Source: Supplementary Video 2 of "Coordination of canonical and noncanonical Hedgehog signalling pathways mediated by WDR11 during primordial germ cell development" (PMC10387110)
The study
The authors use Wdr11-knockout mice and cultured cells to test what the protein WDR11 does in the development of primordial germ cells (PGCs, the precursors of eggs and sperm) and the tissue around them. In mouse embryos, PGCs normally travel from the hindgut through the mesentery to the paired genital ridges.

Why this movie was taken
It is the knockout half of a pair; Movie 1 is the wild-type slice. A transverse slice of an E10.5 StellaGFP+/+;Wdr11-/- mouse embryo is kept alive in culture. Green is GFP driven by the Stella (Dppa3) promoter, which marks PGCs; the grey image appears to be transmitted light, showing the whole slice. Single panel, one optical section, one frame every 15 min, 40 frames, about 10 h. No clock, scale bar or anatomical labels are printed in the frames.

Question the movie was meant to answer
How do PGCs behave over about 10 h in a slice lacking Wdr11, in position, movement, number and appearance?

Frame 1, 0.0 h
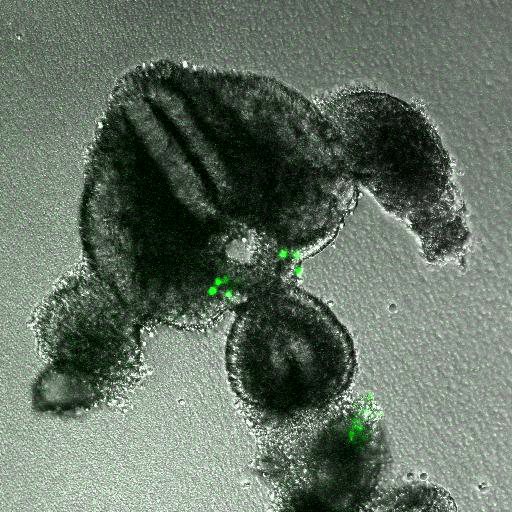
Primordial germ cells in this Wdr11-null slice already sit in two small groups, one on each side of the midline, near where the gut's mesentery joins the dorsal body wall. Three rounded, bright Stella-GFP cells lie at one angle and about four at the other, so at least some germ cells reached this region before filming began, without WDR11. The slit-like neural tube marks dorsal, the pale opening between the groups is probably the dorsal aorta, and the round structure hanging ventrally is probably the hindgut. The bulges beside the mesentery root are likely the urogenital ridges, where the gonads form.

In normal embryos, germ cells leave the hindgut epithelium, crawl through the mesentery and split left and right, guided and kept alive by somatic signals such as KIT ligand and CXCL12, while dividing. WDR11 is known from other work to support primary cilia and Hedgehog signalling, so its loss could affect the germ cells themselves or the tissue that guides them.

The later frames will test whether these cells move, divide or disappear. Diffuse signal in ragged tissue ventral to the gut could be stray germ cells, or autofluorescence from damaged tissue; a single frame cannot separate these or show motility.

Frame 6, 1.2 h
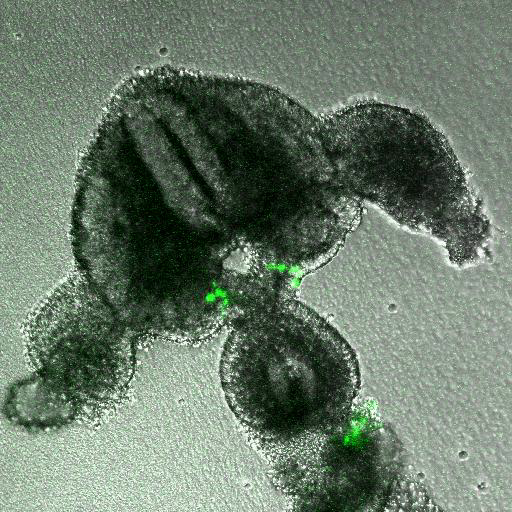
The germ cells are alive and changing shape, but neither group has clearly gone anywhere. On the side nearer the dark body wall, separate round cells drew into a curved, elongated form by 0.5 h, rounded up again, and by 1.2 h formed a tighter cluster with a ragged strand toward the gut. Such remodelling within 15-30 min suggests active actomyosin and changing contacts between cells, so losing WDR11 has not frozen their motile machinery.

On the other side the three cells mostly held their places until 1.0 h; then Stella-GFP appeared on the aortic side of the innermost cell, making a short row. This could be a protrusion, a division, or a neighbour entering the optical section, so it is not yet evidence of more cells.

The hindgut has broadened while the slice shifts, probably settling in culture, so I judge germ cell position against the aorta and mesentery root. Measured that way, net displacement is small. The ventral signal persists without resolving into cells.

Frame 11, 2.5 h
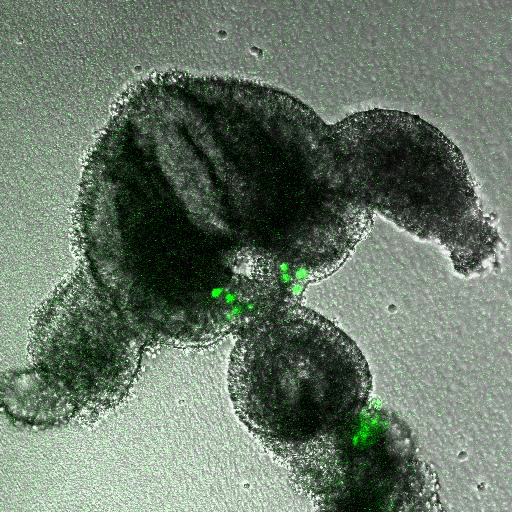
The germ cells keep remodelling, and both groups are now looser without either leaving the mesentery root. Beside the dark body wall, the tight cluster opened between 1.5 and 2.5 h: the outermost cell rounded up and separated while its neighbours spread toward the mesentery, where a faint spot now lies nearest the midline. Relative to the aorta, these shifts are about a cell diameter and point in different directions, which fits local crawling or loosening adhesion better than shared guidance.

On the other side, the row pointing toward the aorta shortened by 1.8-2.0 h, then became two small round bodies stacked dorsoventrally by 2.5 h. Extension, retraction and rounding suggest active motility. The pair could be daughters of a division, but two bodies were already partly visible in the row at 1.2 h, so rearrangement is equally plausible.

The aortic opening and gut lumen are blurring as the slice settles or thickens, so newly resolved spots need not be new cells. The ventral signal remains diffuse.

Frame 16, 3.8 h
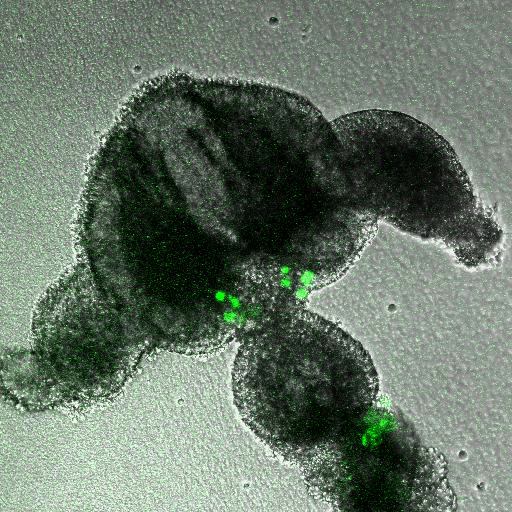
The germ cells still probe and reshape locally, but none makes sustained progress toward a ridge. Beside the dark body wall, the outermost cell stays compact. The loose, dim cells ventral to it stay ragged until about 3.2 h, then give way to a brighter, rounder body by 3.5 h, probably through retraction or a cell rising into the optical section. The faint spot nearest the midline fades into haze by 3.8 h. No fragments appear, so leaving the focal plane is likelier than death, though neither is proven.

On the other side all four cells persist. The two outer ones move with the tissue, while the stacked pair lags slightly, widening the gap between them by only a fraction of a cell diameter. The pair has not divided again or dispersed.

The aortic opening has almost disappeared, through collapse or defocus, making the mesentery root the safer reference. So these cells retain contractility, while directed migration remains undemonstrated; without the wild-type slice, this cannot be attributed to WDR11 loss.

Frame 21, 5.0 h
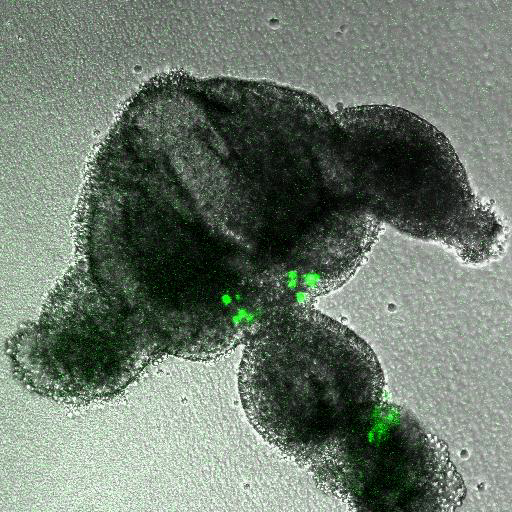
The germ cells are still exchanging neighbours rather than migrating. Beside the dark body wall, the cell next to the outermost one stretched ventrally by 4.0 h, its rear thinning into a strand that still reached back beside the outermost cell at 4.2 h, and by 4.5 h it was pressed against its ventral neighbour. This crossing of about one cell diameter within 45 min, while the outermost cell held its place and the tissue moved only a fraction as far, points to active crawling with renewed adhesion, away from that cell rather than outward. The small dim spot left beside the outermost cell sits where the strand ended, so it is probably a trailing piece of the moving cell's cytoplasm, though a cell mostly out of focus is possible. On the midline side of the cluster a third rounded body stands out at 4.8 h; it was a dim patch there since about 4.0 h, so a cell coming into the section is likelier than a birth.

On the other side all four cells persist. The stacked pair drew together, while the two outer cells, touching at 4.0 h, separated as the ventral one lagged behind the shifting tissue. The pair's renewed contact weakens the idea that it was dispersing. No division or clear loss is visible, and the ventral signal moves with its tissue.

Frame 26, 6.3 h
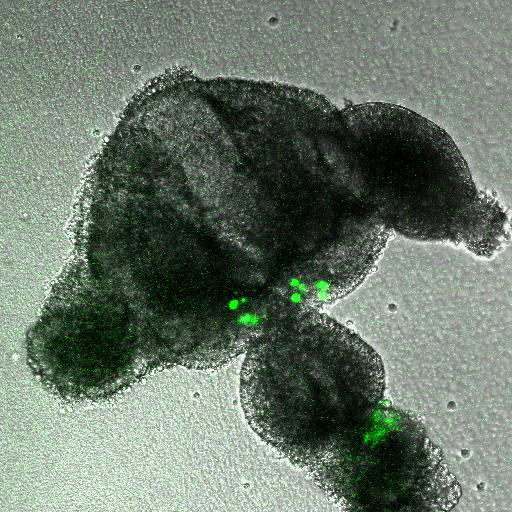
The germ cells on the side away from the dark body wall now form five resolvable bodies, but this need not mean a new cell. The broad outer cell pushed out a ventral lobe by 5.2 h, which lengthened by 5.5 h and resolved into a second, dimmer body by 5.8 h. Division is possible, but the unequal brightness and gradual separation fit two overlapping cells sliding apart just as well, so my earlier count of four may have been low.

The ventral cell, meanwhile, moved nearly one cell diameter toward the stacked pair relative to the surrounding tissue, joining it. This suggests local crawling or tissue shear, and its direction is not toward the ridge. From 5.8 h the lower member of that pair slips to the outer side of its partner, so neighbouring cells are moving in opposite directions.

On the opposite side, the cluster loosened and dimmed around 5.5 h, then became brighter and more compact by 6.3 h, arguing against cell loss. The outermost cell and its small companion stay together. The limb bud on that side has drawn in and rounded, while the slice as a whole spreads slightly, by about 5% in area since 5.0 h, so tissue deformation contributes to the apparent movement.

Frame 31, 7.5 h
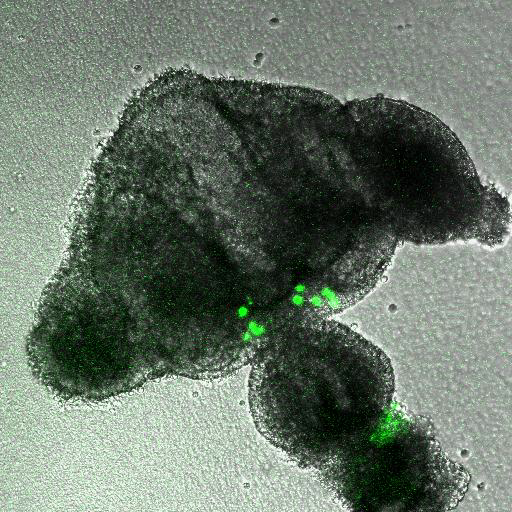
One germ cell now makes the clearest directed move so far, on the side away from the dark body wall. The member of the inner trio facing the outer cells pulls free of its neighbours between 6.5 and 7.0 h, then continues outward and ventrally until it lies beside the outer pair by 7.5 h. Because the other two inner cells stay close together, tissue drift alone cannot explain this shift of about a cell diameter within an hour; active crawling is likely, though local shear remains possible. It leads toward the coelomic edge of the presumed ridge, so this Wdr11-null cell can probably change place laterally, but one short move does not show guidance.

The outer pair closes into one oblong mass, favouring overlapping or adherent cells over newly separated daughters.

Opposite, the cluster extends a ventral lobe by 7.2 h, which becomes a small body by 7.5 h: a protrusion, an uncovered neighbour or a division. The outermost cell briefly elongates toward its small companion, then rounds up, mostly travelling with the tissue. No bright cell is clearly lost.

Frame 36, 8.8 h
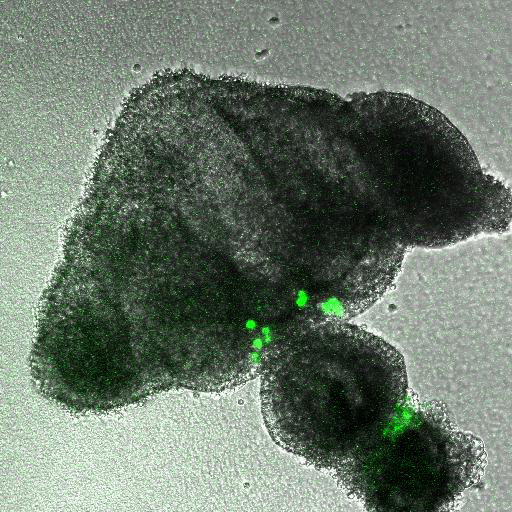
The germ cells rearrange on both sides, joining neighbours on one and separating on the other. Away from the dark body wall, the outward-moving cell is still separate at 8.0 h, closes its remaining gap by 8.5 h and packs with the outer pair into one mass by 8.8 h. The inner pair stays behind and merges into a single oblong profile. Five bodies have thus become two masses through contact or overlap, not loss. The outer pair barely changes its distance from the inner pair, so the late mover probably crawled to it and adhered; its lateral shift has not reversed.

Opposite, the cluster grows a midline-facing lobe by 8.5 h, then splits: an elongated, two-lobed body lies toward the midline and a rounder one ventral to it. Separation of previously touching cells is likelier than division, with no mitotic figure resolved. The ventral body moves nearly a cell diameter toward the coelomic edge, so directions remain mixed. The small companion has disappeared since 7.5 h, through defocus or clearance of a fragment.

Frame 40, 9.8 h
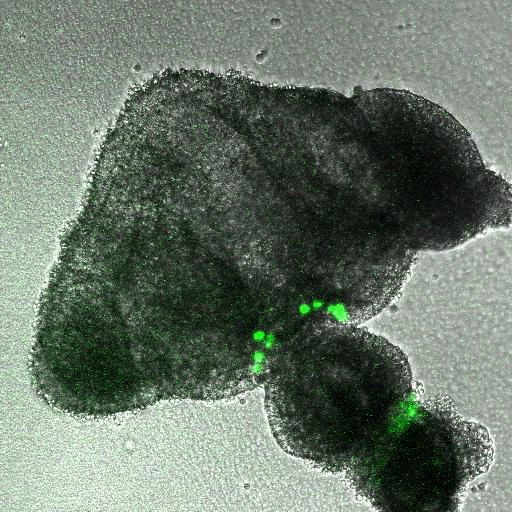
A second germ cell now heads outward on the side away from the dark body wall. The dorsal member of the inner pair swings toward the outer mass by 9.0 h, becomes distinct by 9.2 h and is clear of its partner by 9.5 h, with the gap wider still at 9.8 h. Relative to the tissue it advances about two-thirds of a cell diameter in an hour while its partner mostly follows the tissue, so active crawling is likelier than drift, along much the same route as the earlier mover. The outer mass rounds up, then puts out a lobe facing this cell from 9.5 h, either a protrusion or a packed neighbour re-emerging.

Opposite, the two-lobed body compacts by 9.2-9.5 h and stretches again by 9.8 h, favouring shape change over division. The other three cells largely travel with the tissue.

Over about 10 h, then, Wdr11-null germ cells remain motile but make only short moves near the mesentery root, without clear division or loss of a bright cell. In the paired wild-type slice, by contrast, many germ cells leave the mesentery in the same time and pack into two masses under the surface of the ridges, though one slice of each genotype cannot show that WDR11 makes the difference.

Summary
Mouse germ cells normally crawl from the hindgut through the mesentery to the genital ridges, guided and sustained by somatic signals such as KIT ligand and CXCL12. In this Wdr11-null slice, Stella-GFP cells already flanked the mesentery root at 0 h, so at least some had made most of that journey without WDR11. They remained bright and changed shape throughout, probably through actomyosin contraction and changing adhesion. Up to about 6 h they mainly stretched, rounded up and exchanged neighbours. On the side away from the dark body wall, one cell then left the inner trio (6.5-7.5 h) and joined the outer cells by 8.8 h; a second left its partner along a similar route (9.2-9.8 h). Opposite, the cluster opened into a loose dorsoventral file by 9.8 h. Meanwhile the slice spread by roughly a quarter in area as its limb buds rounded up, the neural tube lumen and presumed aorta disappeared from view, and the germ cells were largely carried along with the tissue. Expansion over 10 h is usual for such slices (PMC7181751).

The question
The germ cells stay beside the mesentery root (0.0, 5.0 and 9.8 h), and the two groups end about as far apart as they began, although the slice has grown, so neither shows sustained group migration. Individual cells do move, by about one cell diameter at a time in mixed directions, most clearly outward at 6.5-7.5 and 9.2-9.8 h. Resolvable bodies go from about seven to nine, and GFP-positive area nearly doubles in the first 3 h and then holds, which fits cells coming into the section better than births; I saw no convincing division and no clear death of a bright cell. The cells look rounded to irregular and stay GFP-bright. The wild-type slice behaves differently. It begins with more germ cells, about 2.5 times the GFP-positive area, in one band across the mesentery, and ends with most packed into two masses under the surface of the ridges and a few stragglers in the mesentery and gut wall. Their spread along the left-right axis grows by about three quarters, against almost none in the mutant. This fits fewer germ cells and weaker lateral migration without WDR11, but the slices began with cells in different places, may come from different body levels, and number one per genotype.

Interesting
First, two mutant cells take similar outward routes late, toward cells already at the edge of the presumed ridge. Wild-type cells also pack together at the ridges, and blocking E-cadherin in E10.5 slices reduces such coalescence (PMC12409985), so attraction or adhesion between germ cells is possible, as are a somatic cue or tissue shear. In earlier slices a Hedgehog inhibitor slowed germ cells without changing their directionality, and germ cells themselves lack primary cilia (PMC7181751), so loss of WDR11 may act through the ciliated somatic cells around them. Confidence is moderate for active movement, low for guidance. Test: track cells in 3D against labelled somatic nuclei in both genotypes, with CXCR4, KIT or E-cadherin blocked.

Second, no clear division appears among seven or more cells in 10 h. A doubling time of 12.6 h reported for normal germ cells between E9.5 and E12.5 (PMC5301161) would predict several. Proliferation may be slowed by the mutation or by culture, or divisions may be missed. Confidence is low. Test: EdU and phospho-histone H3 in both genotypes, plus a live histone reporter.

Third, diffuse signal ventral to the gut persists for 10 h without resolving into clear cells. The wild-type movie has a comparable bright patch at a ragged tissue edge away from the ridges, so it is probably autofluorescence or damaged tissue, not germ cells misplaced by loss of WDR11. Confidence is high that it persists, moderate that it is not specific to the mutant. Test: stain for SSEA1 or KIT, and image GFP-negative littermates.

